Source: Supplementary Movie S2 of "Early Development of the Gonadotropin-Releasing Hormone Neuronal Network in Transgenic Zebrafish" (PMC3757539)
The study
The authors use a stable transgenic zebrafish line in which the GnRH3 promoter drives Emerald GFP (EMD), a bright GFP variant, to follow several populations of GnRH3 neurons in live, transparent embryos by confocal timelapse imaging.

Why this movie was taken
It is part of the basic description of the terminal nerve population, which is associated with the olfactory region. One of the two bilateral clusters is filmed in a live, untreated GnRH3:EMD embryo embedded in agarose, ventral view. Green is EMD, reporting GnRH3 promoter activity; other tissue is not labelled. Single panel. Frames are projections of confocal z-stacks (0.5 µm steps, 40× objective, with digital zoom for following a specific group), one every 15 min from 24 to 31 h post fertilization (hpf). A title card comes first; the age in hpf, a z position and a 20 µm scale bar are printed in the frames. The direction of anterior is not marked.

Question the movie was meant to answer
How do the cell cluster and its neural projections behave over this period of development?

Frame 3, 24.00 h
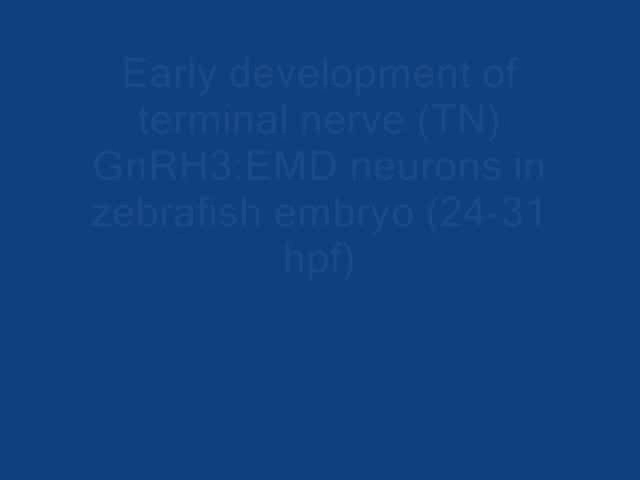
The terminal nerve GnRH3 neurons form a small cluster on each side of the head, beside the developing olfactory organ. In zebrafish, GnRH3 is the GnRH form linked to control of the pituitary, and terminal nerve GnRH cells are also thought to modulate olfactory and visual circuits. Other work places their first appearance at about 20 hpf in a GnRH3:EMD line [PMC4122407] or about 24 hpf in another account [PMC13342788]; they later send fibres into the forebrain, across the midline and toward the hypothalamus and retina. Whether they arise from olfactory placode, neural crest or both has been debated, with more recent lineage tracing favouring the preplacodal ectoderm [PMC5749950].

Here the GnRH3 promoter drives EMD. If the protein fills the cytoplasm, as GFP variants usually do, it should reveal somata and fine neurites alike. Its brightness will lag behind promoter activity, because the protein must accumulate and mature, and it does not measure peptide release. Filming one cluster every 15 min from 24 to 31 hpf tests whether the somata stay together or move, and whether their processes extend steadily or explore and retract. Unlabelled neighbours and guidance substrates will remain invisible.

The neurons' state cannot yet be judged, since this opening frame is only the title card and contains no cells. The first embryo image will have to supply the baseline for cell number, cluster shape and existing projections.

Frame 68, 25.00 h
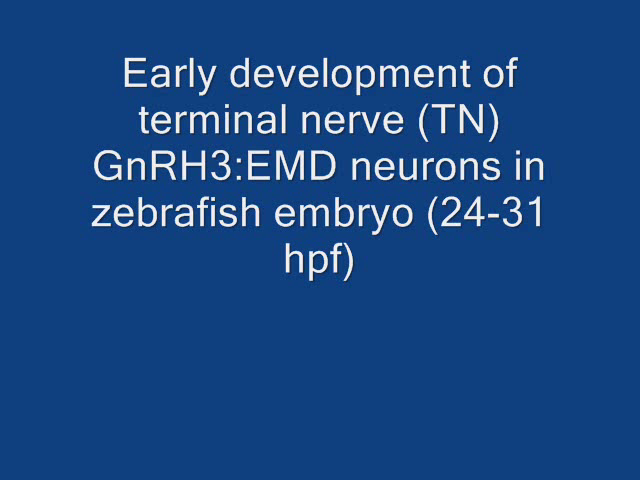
The terminal nerve neurons are still unobserved: the title card fills this whole interval, so nothing can be said about their somata, projections or EMD level. The hour implied by the frame labels is playing time for the title, not an hour of recorded development, and the age printed in the embryo frames should be used once it appears.

The card does confirm the 24–31 hpf window. In other zebrafish work, the anterior and postoptic commissures are laid down between about 20–24 and 36 hpf [PMC6372587], and pioneer olfactory axons already run along the brain wall by 20 hpf [PMC5561127]. GnRH3 neurons filmed now would therefore not be the first axons in the region and could have older fibres to follow. Their growth cones would probably still be choosing paths, when short-lived branches and retractions are as likely as steady extension. Whether this cluster behaves that way remains to be seen.

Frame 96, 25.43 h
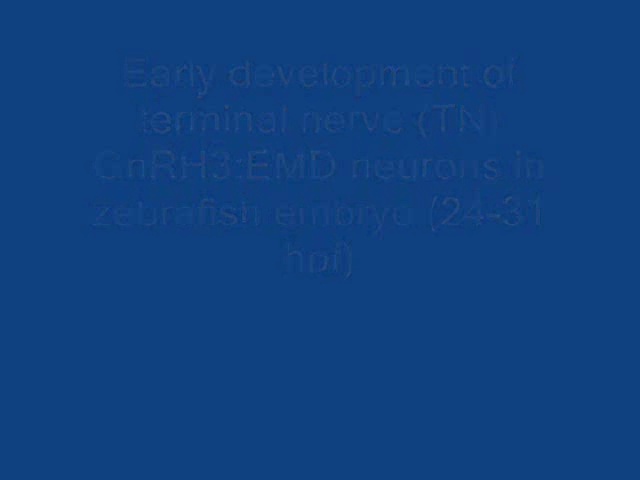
The terminal nerve neurons have still not been shown: only the title fades out here, so this interval carries no information about their somata, neurites or EMD level, and the fade is not a change in the reporter.

When the embryo appears, the first thing to establish is how far the cells have already differentiated. Because EMD must be made and mature before it can be seen, any neuron bright at the start of filming must have switched on the GnRH3 promoter some time earlier, probably hours before. If such cells already carry processes, then promoter activation and neurite outgrowth overlap in this population. If they are rounded and bare, outgrowth probably follows GnRH3 expression, and the movie could catch its start. Cells that brighten later could be newly expressing neurons or existing ones moving into the imaged depth, which the printed z position may help to separate.

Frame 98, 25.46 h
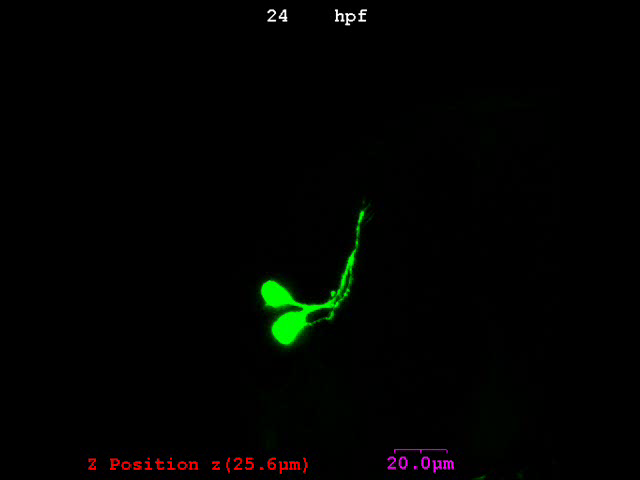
By 24 hpf, the age printed on this first embryo image, the terminal nerve neurons are already extending neurites, so GnRH3 promoter activation and outgrowth overlap in this population. The cluster consists of two apparent somata, each roughly 12 µm across and tapering toward the same side. EMD fills them to saturation, so a third overlapping cell or a modest rise in expression could go unnoticed.

Their processes meet within about 10 µm, then turn sharply and run together for a total of about 50 µm. The lower cell also sends a thin, beaded branch that rejoins the bundle. This suggests fasciculation, probably through adhesion between neurites, with later fibres following a pioneer, though a shared unlabelled substrate could also align them. Several strands run along the proximal part, but one leads distally and ends in fine, splayed filaments, as expected of a growth cone with filopodia. The shared bend probably marks a guidance boundary. Later frames must show whether the tip advances.

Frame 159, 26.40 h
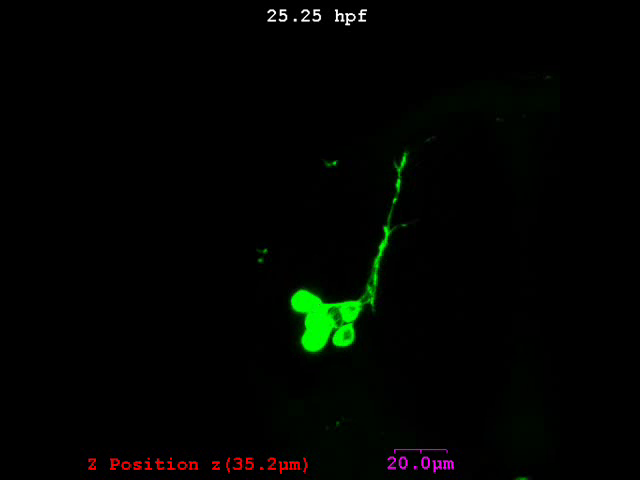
Additional terminal nerve neurons are switching on the GnRH3 promoter beside the first two, while the projection lengthens. By 24.25 hpf a faint ring appears next to the lower soma; a second follows at 24.5 hpf in the gap beneath the shared process, and both brighten almost in place through 25.25 hpf. A third dim profile fills in beside the second from 25 hpf. That favours EMD accumulating in resident cells over labelled cells migrating in, though changing depth may contribute. The lower soma becomes two-lobed by 25 hpf, so another cell has emerged or separated there. The rings' dark centres are probably nuclei, so EMD may not diffuse freely throughout the cell, as I assumed.

Measured from the bend, the tip advances from about 40 to nearly 60 µm, roughly 15 µm/h, confirming active outgrowth. The bend and somata shift together, probably through embryo growth or drift. The thicker bundle also reaches farther, now ending near a new side branch, possibly a follower's growth cone exploring away from the pioneer.

Dim EMD-positive specks, not joined to the cluster, appear on its far side from 24.75 hpf. They are probably pieces of fibres from another GnRH3 population; in a companion movie of this line, trigeminal axons have already spread over the front of the head by 24 hpf.

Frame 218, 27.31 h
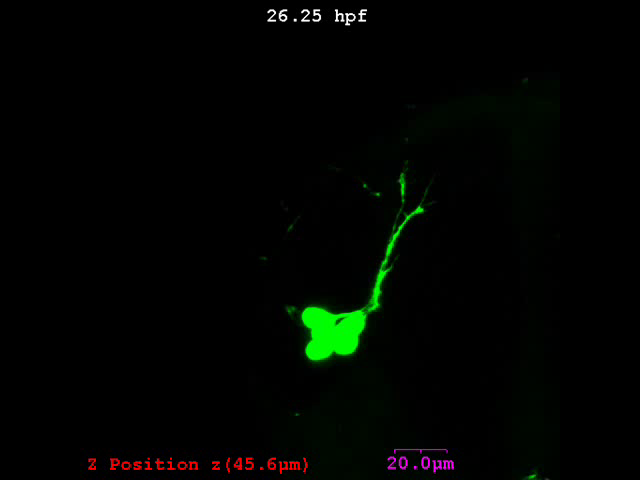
The projection is now remodelling as its growth cones search, rather than simply extending. Its tip keeps its length to 25.5 hpf, draws back from about 60 to 45 µm beyond the bend by 25.75 hpf, and recovers to about 55 µm by 26.25 hpf. The earlier side branch is gone by 25.5 hpf, so it was a brief probe. The bundle then forks about 40 µm out into a thin strand and a thicker arm with filopodia. This is probably a follower leaving the pioneer, or one axon branching. Because the printed z position changes too, newly sampled depth could explain part of the apparent retraction and fork.

A separate, dim, beaded fibre meanwhile advances toward the projection from the cluster's far side. Its leading end covers about 20 µm between 25.25 and 26.25 hpf while its rear hardly moves, so it is growing rather than drifting. It has no visible link to these somata and is probably a trigeminal sensory axon crossing the skin, though the movie cannot show its origin.

The newer neurons' EMD rises to saturation by 25.75–26 hpf, supporting accumulation in resident cells. Their dark centres fill, so my inference of nuclear exclusion is weakened, although bright overlying cytoplasm could hide nuclei. The somata stay clustered, none visibly leaving along the projection.

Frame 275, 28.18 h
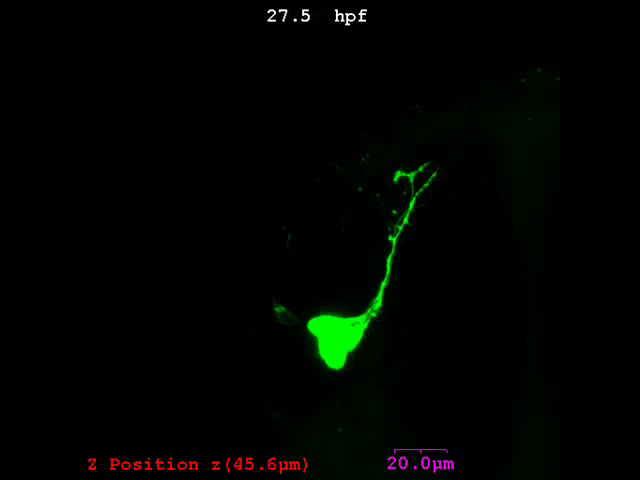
The axons are searching rather than gaining ground. One fork arm shoots out to about 70 µm beyond the bend at 26.5 hpf, then by 26.75 hpf shortens by roughly 20 µm, leaving a bulb-like end, as when a growth cone collapses after losing its footing. The arms draw together by 27 hpf, probably through adhesion, and the tip splays into new branches by 27.5 hpf. Nearer the somata, side sprouts last a frame or so. The net reach is almost unchanged, about 55 to 58 µm, and the printed z position matches at both ends, though not in between. Several strands near the base suggest that newer neurons have added axons.

The separate beaded fibre meets this region: its front stops beside the shaft by 26.75 hpf, and at 27 hpf a short branch from the projection ends within about 3 µm of it. The fibre then breaks into isolated specks by 27.5 hpf. It may have withdrawn after contact, but it could equally lie at another depth and have left the imaged stack.

The somata pack together: the gap beneath the shared process closes and the four lobes become a compact wedge, though EMD saturation hides cell borders. A faint, ring-like profile becomes clearer on the cluster's other side, probably another neuron accumulating EMD, or one entering the imaged depth. A thin process reaches toward it at 27 hpf, then is gone.

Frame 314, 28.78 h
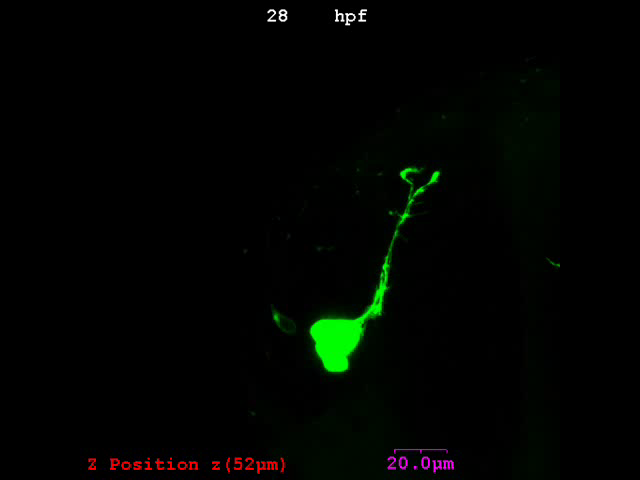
The two growth cones are pausing and reshaping rather than advancing, so the stall continues. At 27.75 hpf both arms of the fork carry fine filopodia and the outer one reaches about 62 µm beyond the bend. By 28 hpf it is back near 56 µm and ends in a compact club, while the inner arm has curled into a thick hook. That is probably filopodial withdrawal with actin rearrangement, as growth cones do at choice points in other neurons, although the deeper printed z position could hide filopodia. Meanwhile, thin new sprouts project from both sides of the shaft a few micrometres behind the fork, so probing is not confined to the tips.

The somata stay together, and a constricted lower lobe stands out again, so the neurons remain distinct within the saturated wedge. The outlying neuron remains dim, ring-like and tapered away from the cluster, without the rapid EMD rise of earlier recruits. A short, separate fibre appears far from the cluster at the edge of the scanned field, on the side beyond the projection. It is probably an axon of another population, such as the trigeminal neurons, newly within the imaged depth. The opposite terminal nerve cluster is an unlikely source, since in a companion ventral movie the two clusters lie far apart and neither has sent a fibre across by this age.

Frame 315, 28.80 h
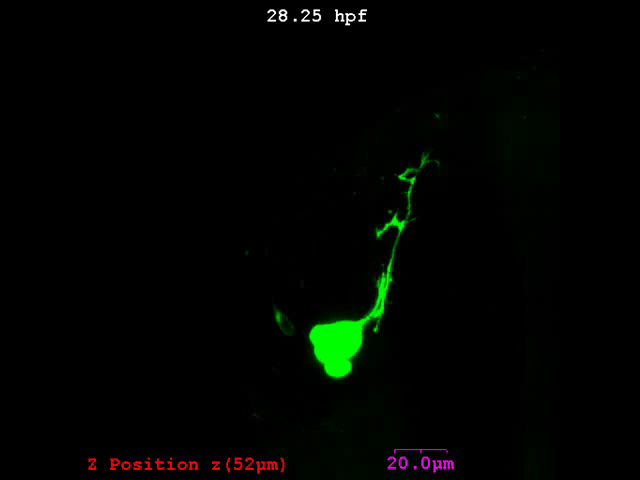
The distal projection thins to a single strand while a new growth cone forms about 20 µm behind its tip. Beyond that point the shaft's EMD signal falls to about half, and a forked branch about 10 µm long now reaches sideways where a short sprout stood. The signal lost distally and gained here suggests that the thicker of the two axons has withdrawn and rebuilt its growth cone at this site, though a sprout stabilised by microtubules could look the same. The printed z position is unchanged, which makes a depth shift less likely.

The inner arm keeps its hook, with its corner almost where it was. A growth cone with fresh filopodia now rises beside it, about 63 µm beyond the bend against 56 µm before. A faint strand links it directly to the fork, and it also overlaps the hook's end, so it may be the outer arm swung inward, a new branch, or an extension of the hook. The club-like ending has gone.

Near the base, strands ending at staggered distances and a short, knobbed backward sprout fit followers searching along the pioneer. The somata stay together, with the lower lobe rounder and more distinct. The isolated fibre is no longer visible, so its origin stays unresolved.

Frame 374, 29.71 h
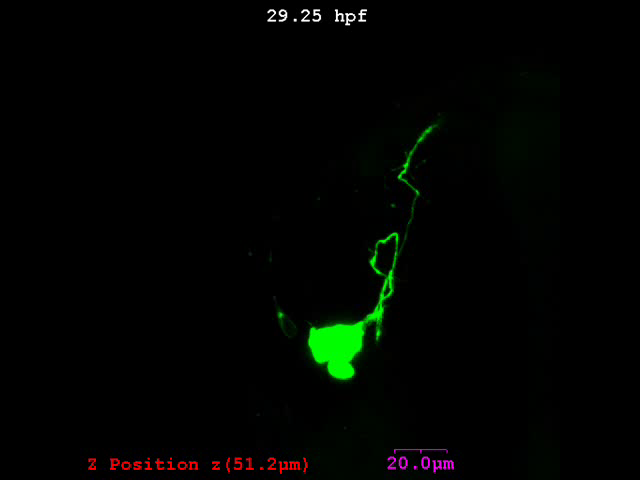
The leading axon breaks its stall by changing which branch leads, while a second axon turns back toward the somata. The previous leading tip swings sideways at 28.5 hpf, shortens to a blunt end by 28.75 and is gone by 29. The hooked arm beside it, present since before the switch, then becomes the main path, and its corner remains as a sharp zigzag. From there the tip gains about 15 µm by 29.25 hpf, reaching about 78 µm beyond the bend. Competing branches probably settled as microtubules entered the one with better adhesion or guidance.

The forked branch lengthens, hooks backward and by 29.25 hpf meets the shaft again: a curved arm about 23 µm long closes a loop nearly 40 µm around. The shaft is thick up to this branch and thin beyond it, favouring a follower's rebuilt growth cone over a pioneer sprout. It probably rejoined by adhering to other axons, though the projection cannot prove contact. Printed depth is steady from 28.5 hpf.

The somata stay clustered. The outlying neuron remains dim, with a thin process now visible from its tapered end.

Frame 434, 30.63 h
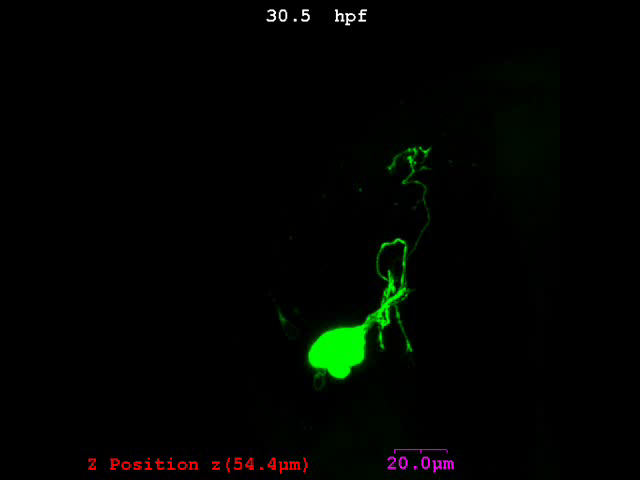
The lead axon loses ground again while neurites nearer the somata branch in other directions. Its tip falls back from about 78 to 67 µm beyond the bend, mostly by 29.75 hpf. A side branch from the zigzag then lengthens and curls backward, and by 30.5 hpf the end is a tangle of short branches. My suggestion that the previous switch had settled the competition was premature. The growth cone probably still lacks a decisive cue, although the greater printed depth could hide some length.

Near the base, one process climbs inside the loop at 29.75 hpf, and at 30 hpf a strand briefly pokes a few micrometres past the loop's top before withdrawing, so followers test the pioneer's route without keeping to it. A spur emerges sideways by 30 hpf. A faint backward process appears at 30.25 and is a brighter, knob-ended fibre about 18 µm long by 30.5, beside the older backward sprout. Followers are probably defasciculating here, as at a choice point. The loop persists but rounds and thins, probably under tension.

The somata round into a tighter mass. The outlying neuron's peak EMD signal falls by about half between 29.75 and 30.5 hpf, through dimming or a shift in depth. A faint ring beside the lower lobe at 30.5 hpf, at unchanged printed depth, is possibly another neuron beginning to accumulate EMD.

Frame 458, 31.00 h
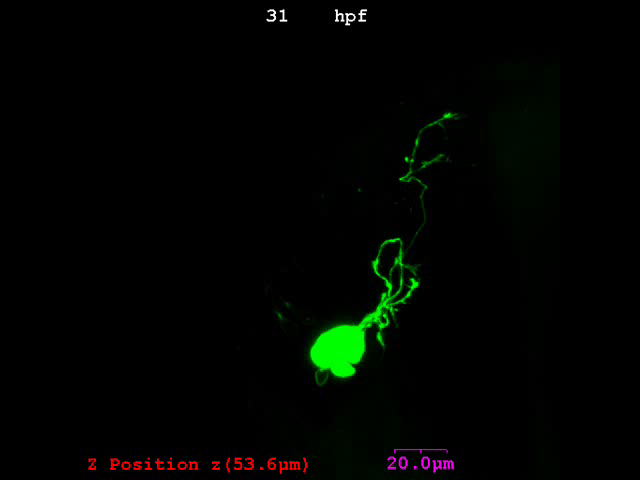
The lead axon breaks out of its tangle by committing to one branch. By 30.75 hpf a thin, filopodium-like process shoots about 10 µm forward, and by 31 hpf it has thickened and ends in a knob with a fine filament, about 80 µm beyond the bend. The backward-curled rival shrinks to a stub, though a sideways branch survives. Microtubules probably entered the favoured filopodium. This only regains the 29.25 hpf maximum, so lasting commitment is unproven.

Near the base, the 18 µm backward fibre disappears, probably by withdrawal, though the printed depth is about 3 µm shallower at 30.75 hpf. A stout, filopodia-bearing growth cone extends outward and a process again climbs inside the loop. Followers are probably still sampling directions, and a new swelling on the loop may be one travelling along it.

The somata remain clustered. The ring persists beside the lower lobe but stays dim, so any EMD accumulation is slow. The outlying neuron is also dim, and a second faint, elongated profile is now visible beside it, possibly a neighbouring neuron. Across the movie, reach roughly doubled from 40 µm, about 6 µm/h net, because much of the faster outgrowth was lost to retraction.

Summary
Terminal nerve GnRH3 neurons switch on the GnRH3 promoter, remain clustered, and send neurites out along a shared path that their growth cones test by trial and error. At 24 hpf two EMD-filled somata already shared a bent, fasciculated projection reaching about 40 µm beyond the bend. Neighbouring cells gained EMD from 24.25 hpf, saturating by about 26, while the tip reached nearly 60 µm by 25.25 hpf. From 25.75 to 28 hpf advance stalled as arms forked, shot out, withdrew and sprouted side branches. A separate faint fibre, probably trigeminal, grew up to the projection by 27 hpf and then broke up or left the imaged depth. By 28.25 hpf the distal shaft had thinned to one strand, and another axon, probably the one that withdrew, curled back into a loop by 29.25. Between 28.5 and 29.25 hpf a hooked arm of the fork took over the lead, leaving a zigzag. After further retraction, the lead neurite reached about 80 µm by 31 hpf, while several shorter neurites explored near the somata. Selective stabilisation of branches, probably by adhesion and microtubule entry, would explain this pattern. The guidance cues and substrates are unlabelled.

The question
The movie answers this partly. The somata stay together: two at 24 hpf become a compact group, with no cell seen leaving along the projection, although saturation prevents a reliable count at 27.5–31 hpf. This fits other work in which GnRH3 neurons pause at the nasal–forebrain junction from 24 hpf to 4 days [PMC13342788]. The projections behave dynamically, with net reach doubling at about 6 µm/h through repeated extension, branching and retraction. The 24, 27.5, 28.25 and 31 hpf frames show this best. Anterior is not marked, but a companion ventral movie with both clusters suggests that the projection runs toward the front of the head. Printed z position rises from 25.6 to 53.6 µm, so some apparent gains or losses may reflect depth. The movie does not identify the target, assign neurites to cells, or test hormone release, and it follows one cluster in one embryo.

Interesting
First, the lead neurite turned by replacing its tip with a neighbouring hooked branch (28.5–29.25 hpf). The hook's corner then stayed within about 3 µm to 31 hpf while the tip beyond it kept changing, as if anchored. Branch selection at a firm contact may contribute to steering. Confidence is moderate; imaging sparsely labelled neurons with a microtubule plus-end marker every minute could test it.

Second, many neurites crowd the base, but only one thin strand extends distally from 28.25 hpf, and one turned back into a loop. Followers may depend on a pioneer yet respond differently to a choice point. The thinning is measurable, but the roles are uncertain. Single-cell labelling and laser ablation of the leading neuron would test them.

Third, EMD rose to saturation within about 1.5 h in early recruits, whereas an outlying neuron tapering away from the cluster brightened slowly to 28 hpf, levelled off and dimmed by about half after 29.75, and a late ring (30.5–31 hpf) stayed faint. They may differ in lineage, maturity or promoter activity. Confidence is low because depth affects brightness; unsaturated imaging, photoconversion lineage tracing and gnrh3 in situ hybridisation could distinguish these.

